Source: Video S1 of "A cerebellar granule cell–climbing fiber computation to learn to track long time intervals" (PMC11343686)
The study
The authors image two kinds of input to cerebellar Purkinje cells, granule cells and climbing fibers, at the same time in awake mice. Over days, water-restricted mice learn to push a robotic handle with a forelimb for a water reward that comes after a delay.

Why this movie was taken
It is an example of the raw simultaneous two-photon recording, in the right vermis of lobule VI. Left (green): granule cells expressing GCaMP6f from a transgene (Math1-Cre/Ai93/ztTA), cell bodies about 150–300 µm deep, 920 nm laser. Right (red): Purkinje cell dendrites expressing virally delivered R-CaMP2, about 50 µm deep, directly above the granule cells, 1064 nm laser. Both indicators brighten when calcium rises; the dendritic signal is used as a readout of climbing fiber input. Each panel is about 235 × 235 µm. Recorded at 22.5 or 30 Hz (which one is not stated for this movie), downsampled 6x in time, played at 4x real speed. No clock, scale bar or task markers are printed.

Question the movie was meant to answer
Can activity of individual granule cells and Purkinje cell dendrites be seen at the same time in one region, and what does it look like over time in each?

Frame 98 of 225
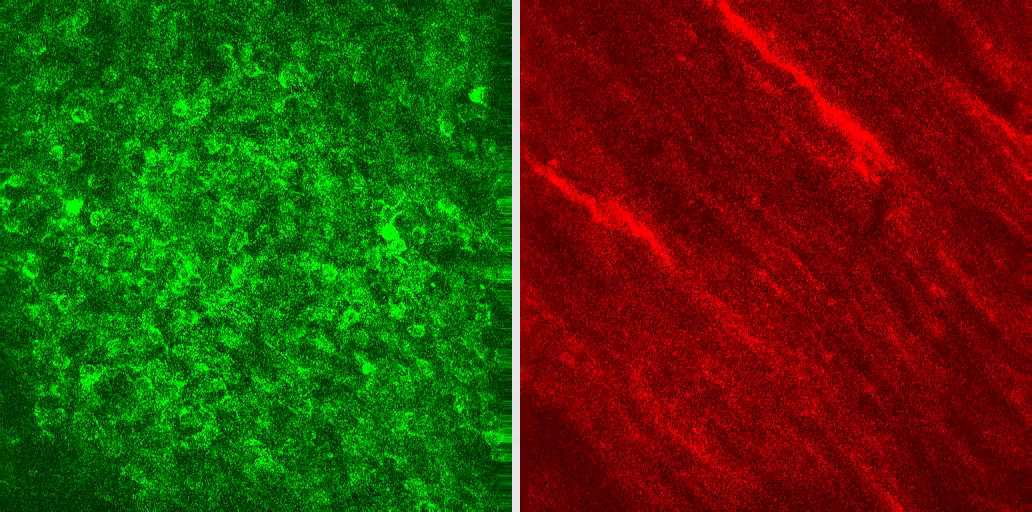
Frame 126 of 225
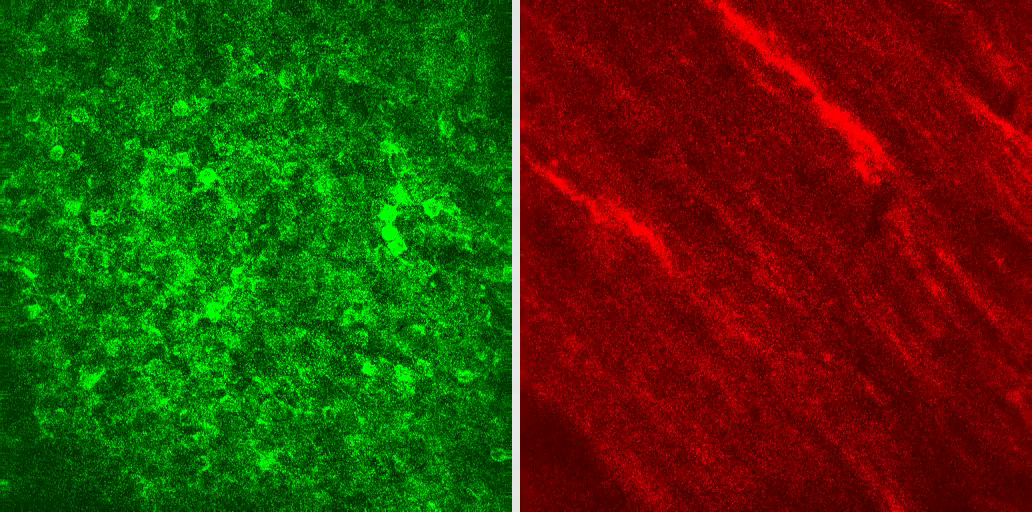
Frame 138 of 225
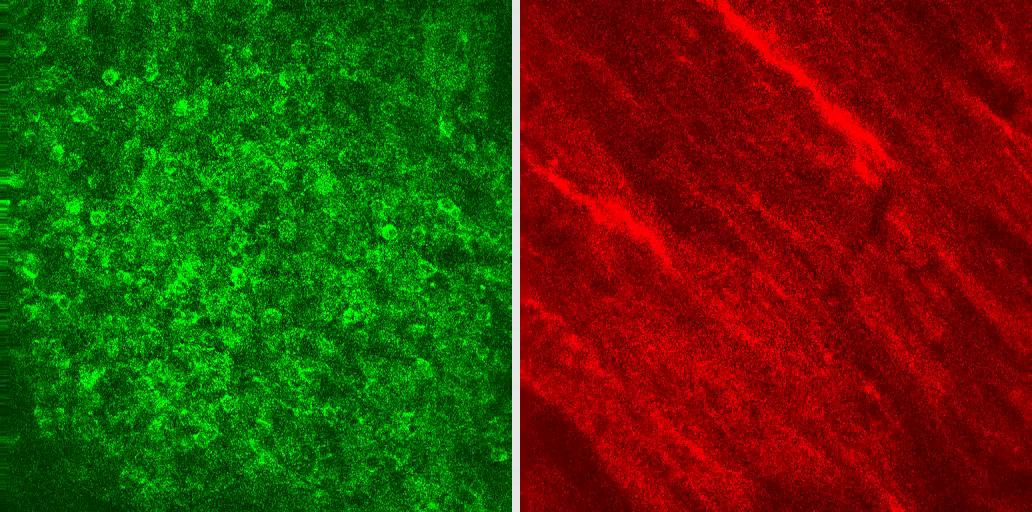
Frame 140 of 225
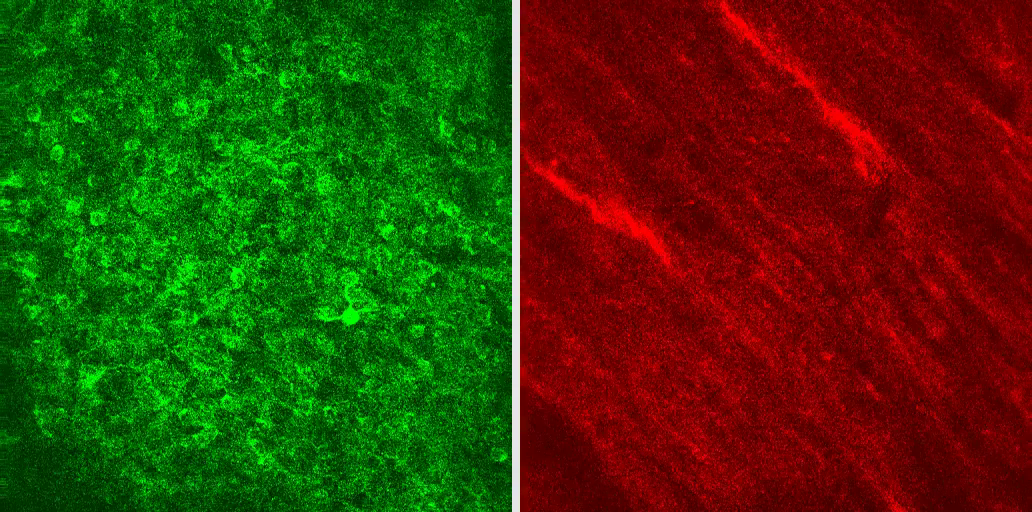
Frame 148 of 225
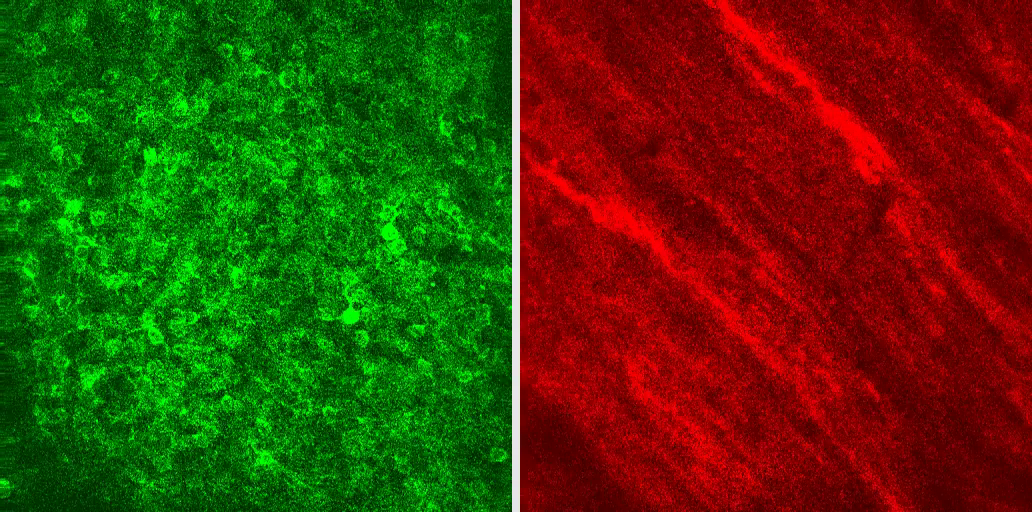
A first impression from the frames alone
One granule cell seems to hand activity to and from the ensemble. Seen in frames: this cell is bright at 103 and dim at 109 with the ensemble on. It is bright at 140–148 and dims as the bout fills in by 152. It is bright at 186–193 and dims as the bout of 205–208 begins. It lights again after the last bout and is bright at 225. It briefly overlaps the onset at 148, so the exclusion is not strict. Inference: the cell may receive mossy fiber input from another task phase, or ensemble activity may recruit Golgi cells that inhibit it. Repeated switching near ensemble onset is more specific than simple independence, but there are only a few episodes.

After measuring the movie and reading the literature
Some granule cells dim when others light up
In one recording, a cerebellar granule cell tends weakly to dim when a large group of its neighbours lights up, but there is no strict hand-over, and 25 of the 112 active cells measured show the same tendency, so this cell is not special.

The tests a hand-over needs came out against it. The cell was bright before only 4 of 11 ensemble onsets; its average fall at onset is no larger than in shifted data (p = 0.21); and its offsets are closer to onsets than chance at only one of four thresholds. It was dim for about 55 early frames whether or not the ensemble was on, once rose with it (frame 63), and began to fall before two of the four onsets. Task-phase alignment and any test of inhibition cannot be done: the movie has no task markers and no Golgi signal.

What is seen is a real granule cell, with visible dendrites and long calcium plateaus, bright and dim in the frames the reader listed. Over the movie it is loosely opposed to the ensemble (r = -0.28, p = 0.053). Its fast changes are opposed too (derivative r = -0.17, p = 0.005), partly because it relights in short ensemble gaps at 99, 129 and 155-156. No one episode carries this, but it is significant only in the second half of the movie.

The cell is not special. With no selection, 18 of 112 active cells oppose the ensemble by a high-pass test and 25 of 112 by a derivative test, where 5.6 are expected. My earlier count of 51 non-ensemble cells was circular, so I chose cells in one half of the movie and tested them in the other: 13 and 18 of 50, then 9 and 17 of 51. Three of the four joint tests beat the shift null; the fourth gave p = 0.06. Inactive patches show nothing by high-pass (3.7%) but 11% by derivative, so a small shared optical effect cannot be ruled out. Motion and focus explain little.

The simplest reading, inferred, is that different granule cells are driven in different behavioural phases. The source paper plots just such groups in trial averages: cells bright before movement and dark in the delay, beside cells that do the reverse (Fig. 4F-H; Fig. S4H). A later preprint with the same task counts 12-19% decreasing cells. Golgi inhibition recruited with the ensemble remains possible: Golgi cells share a network-wide mode in awake mice.

All this is one field in one mouse over about a minute; the other movies show behaviour only. What is left as new is modest: opposition visible within single events. Full recordings, with task phase and movement regressed out, would show whether any fast competition remains.

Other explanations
1. Golgi-cell inhibition recruited with the ensemble (about 15%). For: opposition is fast and shared by 25 of 112 cells by derivative; X relights in dips. Against: X falls before 2 of 4 onsets, stays bright about 3 frames after the 148 onset and rises with the ensemble at 63. The needed tests (Golgi imaging or silencing, finer sampling than 0.2-0.27 s) cannot be run here.
2. Chance plus selection of a striking cell and window (about 10% for X alone). For: whole-movie p = 0.053, onset and most offset tests not significant, first half not significant, 1 of 112 cells chosen. Against: derivative p = 0.005, second half strong, no single episode carries it.
3. Artefact of focus, motion, scaling or compression (about 5%). For: derivative test is positive in 11% of inactive patches, so a small share of the effect may be shared dimming or blur. Against: 22% of all active cells show it (25 of 112) and 49% of the non-ensemble ones (25 of 51, circular selection), high-pass finds 3.7% of inactive patches, these patches are 1.1% brighter, not dimmer, with the ensemble on, and X's process brightens with its soma (r = 0.81).

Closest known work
PMC12889654 (opened by search terms) is nearest: same handle task, dopamine or water reward. 12% of granule cells decrease in the delay (19% in the water group) while 22% (19%) ramp up. Same: opposite-sign groups in one task. Left as new here: moment-to-moment opposition within one raw recording, 25 of 112 cells by derivative, without trial averaging.
PMC11343686 (source, opened): diverse timing and a suppressed minority, trial-averaged.
PMC8153252 (opened by terms): Golgi cells in awake mice share a slow mode tracking whisking and locomotion plus faster differential modes; a possible mechanism, with no granule cell imaging of this alternation.
PMC3411825 (opened by terms): widespread granule cell increases in locomotion with several response categories; no switching cell.
PMC5701187 (abstract only): zebrafish granule cells with varied positive and negative changes.
Lanore et al. 2021 is cited in PMC8153252, but two searches did not find it; not read.

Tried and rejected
Strict exclusion: 14 overlapping frames. Offsets locked to onsets: fails at 3 of 4 thresholds. Mean fall at onset: p = 0.21 (all). X in a coherent anti-ensemble: its highest correlation with another active cell is 0.24. Link to the red climbing-fibre channel: |r| at most 0.16 within 6 frames. Edge-smear width as a movement marker: no useful correlation with the ensemble. Raw-correlation scan: 6 of 112 cells at p < 0.05, no excess. The 51-cell count of a check and joint test of a check: withdrawn as main evidence because cells were chosen on the same data, and replaced by the all-cell count and split-half test. Simple spike-like increments of X are lower with the ensemble on (p = 0.01-0.02), limited by clipping. A check failed on a library argument.

